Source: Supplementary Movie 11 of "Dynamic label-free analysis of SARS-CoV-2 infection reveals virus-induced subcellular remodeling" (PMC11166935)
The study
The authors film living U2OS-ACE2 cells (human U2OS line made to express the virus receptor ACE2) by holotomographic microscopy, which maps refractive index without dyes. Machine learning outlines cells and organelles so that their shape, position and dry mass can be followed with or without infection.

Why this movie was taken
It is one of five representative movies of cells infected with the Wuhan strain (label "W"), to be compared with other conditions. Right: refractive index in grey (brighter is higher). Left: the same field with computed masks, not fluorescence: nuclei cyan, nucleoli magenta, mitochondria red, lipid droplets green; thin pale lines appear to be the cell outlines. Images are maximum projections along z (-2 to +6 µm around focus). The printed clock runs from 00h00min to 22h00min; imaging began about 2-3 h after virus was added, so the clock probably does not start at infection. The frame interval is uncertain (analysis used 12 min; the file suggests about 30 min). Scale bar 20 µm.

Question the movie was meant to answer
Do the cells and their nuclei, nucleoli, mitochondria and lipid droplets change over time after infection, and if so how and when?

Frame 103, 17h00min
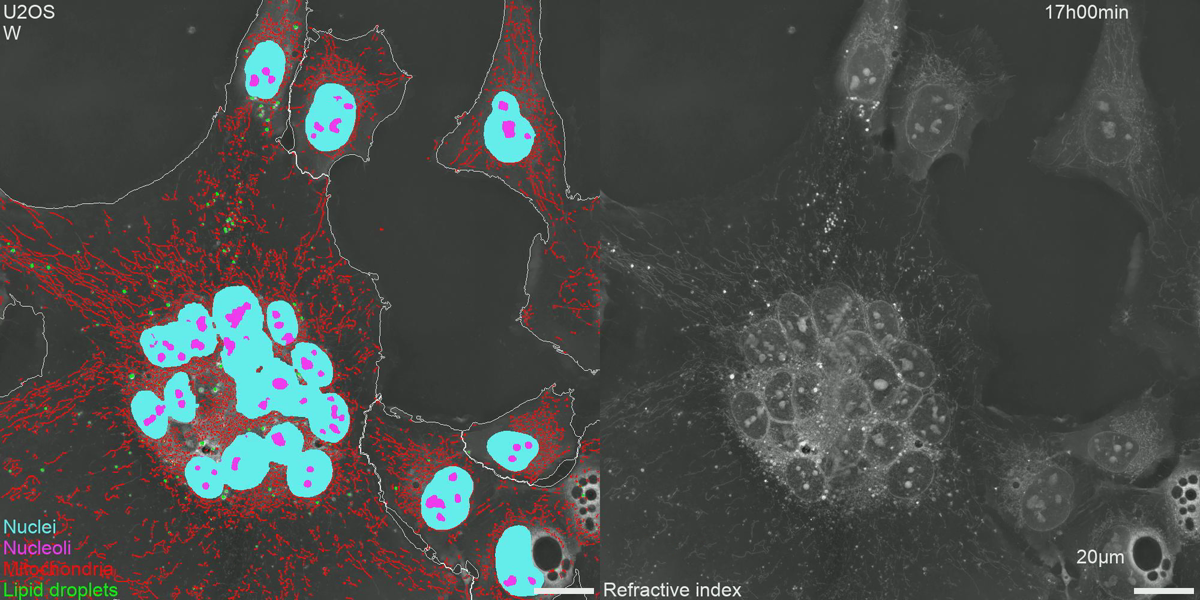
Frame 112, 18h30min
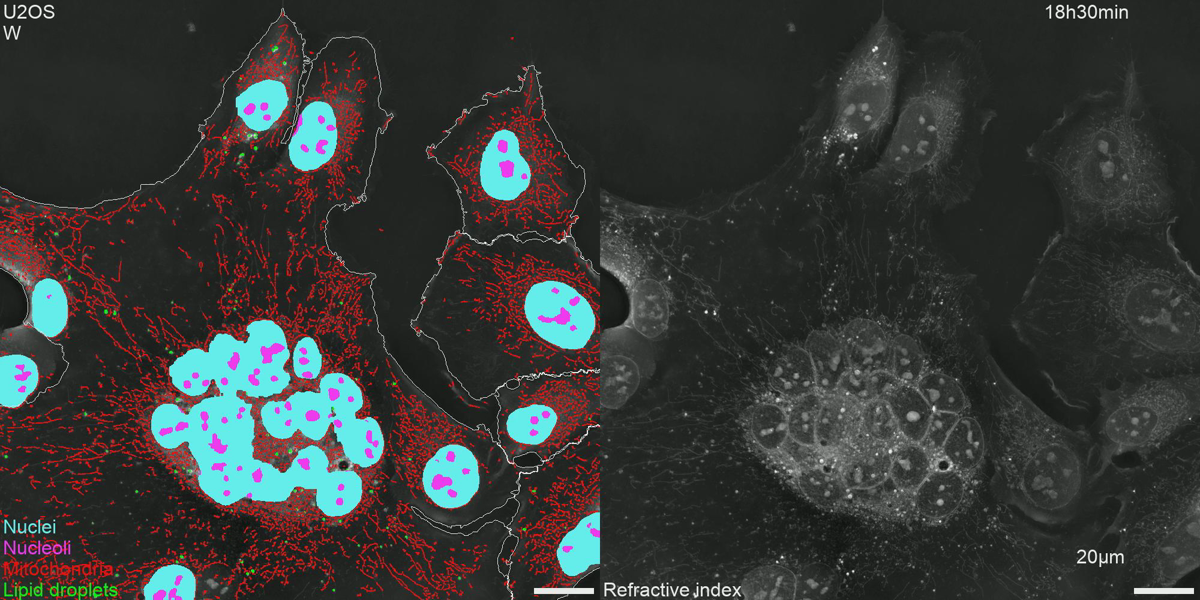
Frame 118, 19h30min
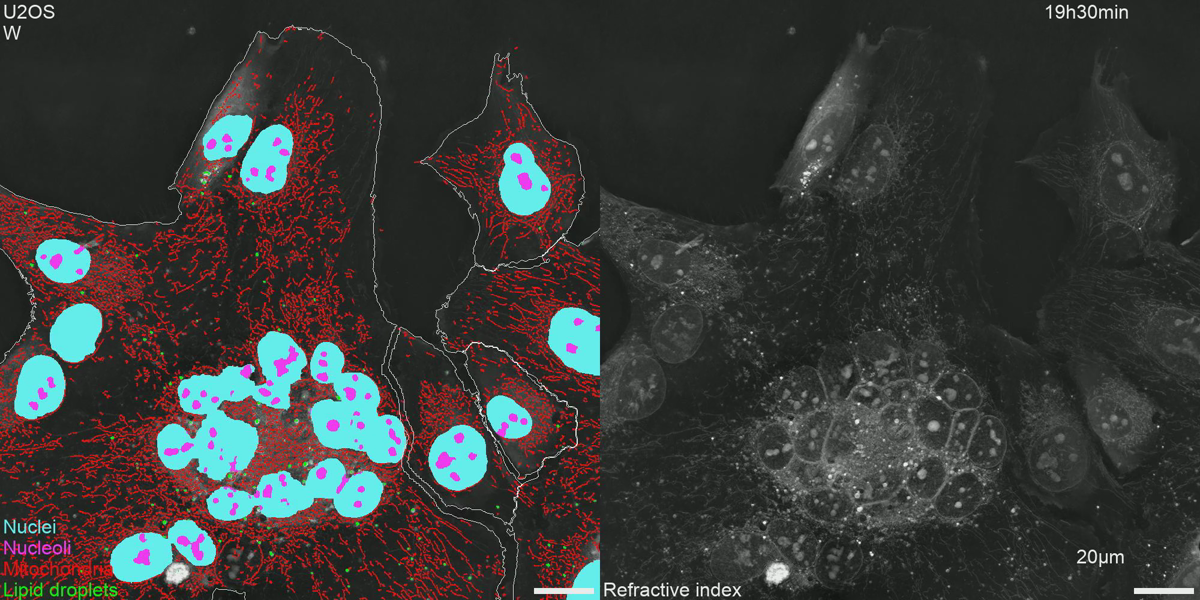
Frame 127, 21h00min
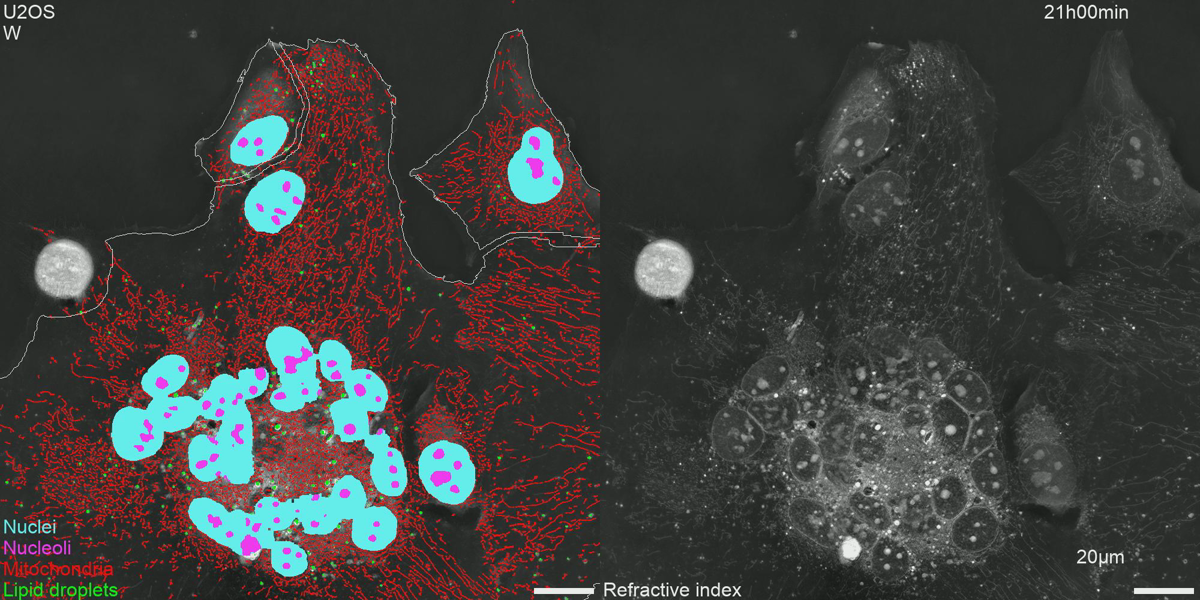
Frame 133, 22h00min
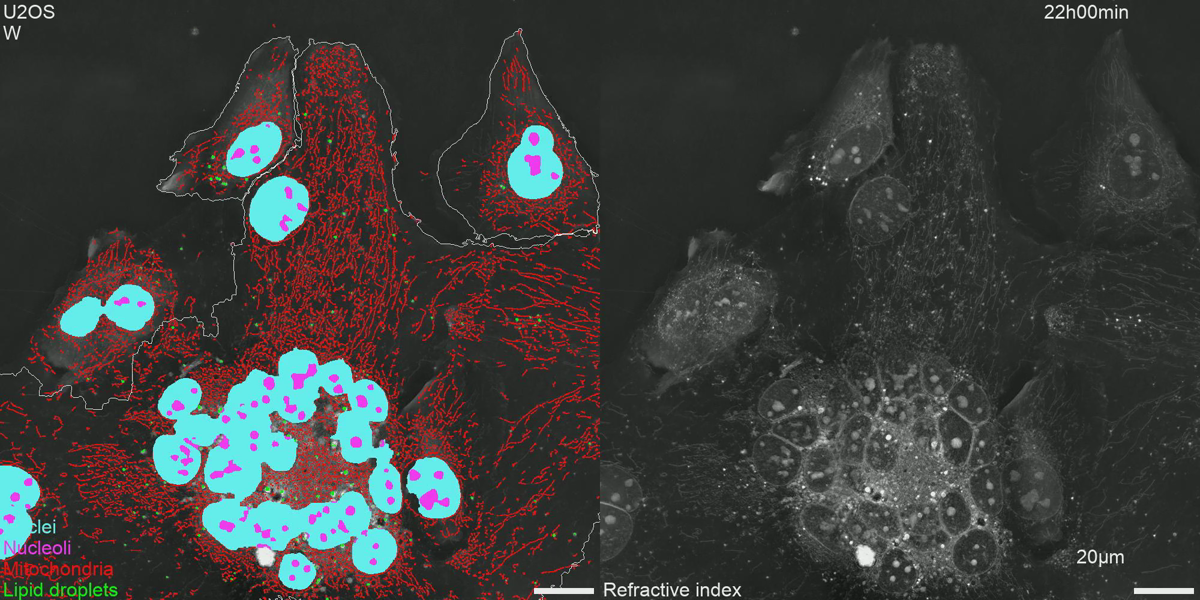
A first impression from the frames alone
Rim nuclei seem to hold their places while inner nuclei cross the hub, so the ring opens, fills and reopens. Seen: the ring is open at 16h00-17h30, largely filled at 18h00-18h30, and open again from 19h00. The changes are not rotation. A nucleus with a bar-shaped nucleolus seems to stay at the left rim from about 16h00 to 20h30, and a small vacuole stays at the right rim for much of that time. A nucleus with one large round nucleolus seems to shift from inside toward the right rim. Established: dynein pulls nuclei toward microtubule-organizing centres. Inference: rim nuclei may be held at a set distance from a hub that excludes nuclei, while late or inner nuclei are pushed out as the hub grows or shifts. Inward pull alone predicts a packed ball, so an outward or excluding force may also act.

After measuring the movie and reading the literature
Nuclear ring widens; its filling is mostly mask error
In one giant cell formed by fusion during SARS-CoV-2 infection, none of 11 tracked nuclei crossed the middle of the nuclear cluster; they turned together and then spread slowly outward, and the ring's apparent filling and reopening came mostly from software that missed one nucleus and coloured in some cytoplasm.

What cannot be settled comes first: this is one syncytium in a flat projection sampled every 30 min. Height changes, microtubules and centrosomes were not tested, and only 11 nuclei of a larger cluster were tracked.

When infected cells fuse, their nuclei gather. The first reader saw the cluster form a ring that opened, filled at 18h00-18h30 and reopened, and proposed that inner nuclei cross a central hub while rim nuclei stay put.

I followed 11 nuclei by nucleolar pattern in the raw refractive-index panel; 130 of 132 tracking steps retraced correctly, and the two failures lie outside the interval used. Half of the observation holds: from 16h00 to 20h30 neighbour order is unchanged, apart from two nuclei lying one behind the other. The other half does not: 0 of 11 cross the hub. The nucleus with the round nucleolus is on the right wall throughout, 20-24 um from the hub midpoint. It does drift outward late, but so do all 11.

The filling is mainly in the computed mask. One dim inner nucleus stays visible beside that nucleus, while the mask misses it at 17h30, finds it at 18h00-19h00 and loses it from 19h30. At 18h30 the mask also spreads over granular cytoplasm and a vacuole. The outline of five surrounding nuclei barely changes, 589, 577 and 592 um2, as its masked fraction goes from 0.36 to 0.65. Against this reading, texture in the newly masked area is intermediate between nucleus and hub, so a hidden nucleus there is possible.

Two movements are real. From 15h00 to 17h30 all 11 nuclei turned the same way, 32 degrees as a group, contradicting 'not rotation' for that period; turning then stopped. From 18h00 to 20h30 the outline widened from 577 to 737 um2, after narrowing from 644 since 16h00. The late opening is therefore partly real. Its cause is untested: spreading, added nuclei and a growing centre all fit.

Five other movies showed no fill-and-reopen by eye; turning was not measured there. The ring itself is not new: Supplementary Fig. 8 of the source shows stained nuclei ringed around a granular, NSP3-positive centre in a fixed syncytium, and the text reports clustering. I found no nuclear tracking in the parts read. Circular nuclear patterns and clustered nuclei with clustered centrosomes are known in other giant cells.

Verdict: stable neighbours are real, crossing is not seen, the fill is largely a mask artefact, and the excluding-hub mechanism is not supported.

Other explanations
A. Inner nuclei cross the hub and are pushed out: 0 of 11 tracks, neighbour order kept; about 3%, nonzero because untracked upper nuclei exist. B. A nucleus moves in height under or over the hub and enters the projection at 18h30: intermediate texture allows it, no nuclear outline is evident in the zoom; cannot be excluded in 2D; about 12% as a main cause. C. Rotation produces the fill: real earlier, but within about 3 deg of zero from 17h30 on. D. An excluding or growing hub widens the ring: fits the outward movement of 11 of 11 nuclei, but so do cell spreading, flattening and added nuclei; needs centrosome, Golgi or microtubule markers and drug tests, none available.

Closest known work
Nearest: PMC11166935 (source; opened) - same cells and infection, nuclear clusters reported and a static nuclear ring pictured; it does not measure turning, neighbour order or widening. PMC10681980 (passages opened): osteoclast nuclei cluster over time with clustered centrosomes, disturbed without Ccr5; similar organisation idea, different cell, no virus. PMC9035892 (passages opened): Langhans giant cells have circular or horseshoe nuclear patterns; static, along the cell border. PMC2788420 (abstract only): centrosome proteins on nuclei after fusion with myoblasts. Older work on microtubules in virus-induced syncytia is recalled only and was not found by a check. Left as new at most: the timed group turning and widening in one syncytium.

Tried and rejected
Rotation from f88 (21 deg): dropped, because tracks B and D fail the round trip there. Fits after f124: dropped, V jumps to another nucleus (residual 46-50 px). Convex-hull hole size across movies: dropped, outer concavities count as holes. Texture test at 18h30: inconclusive. Duplicate frames removed before counting.

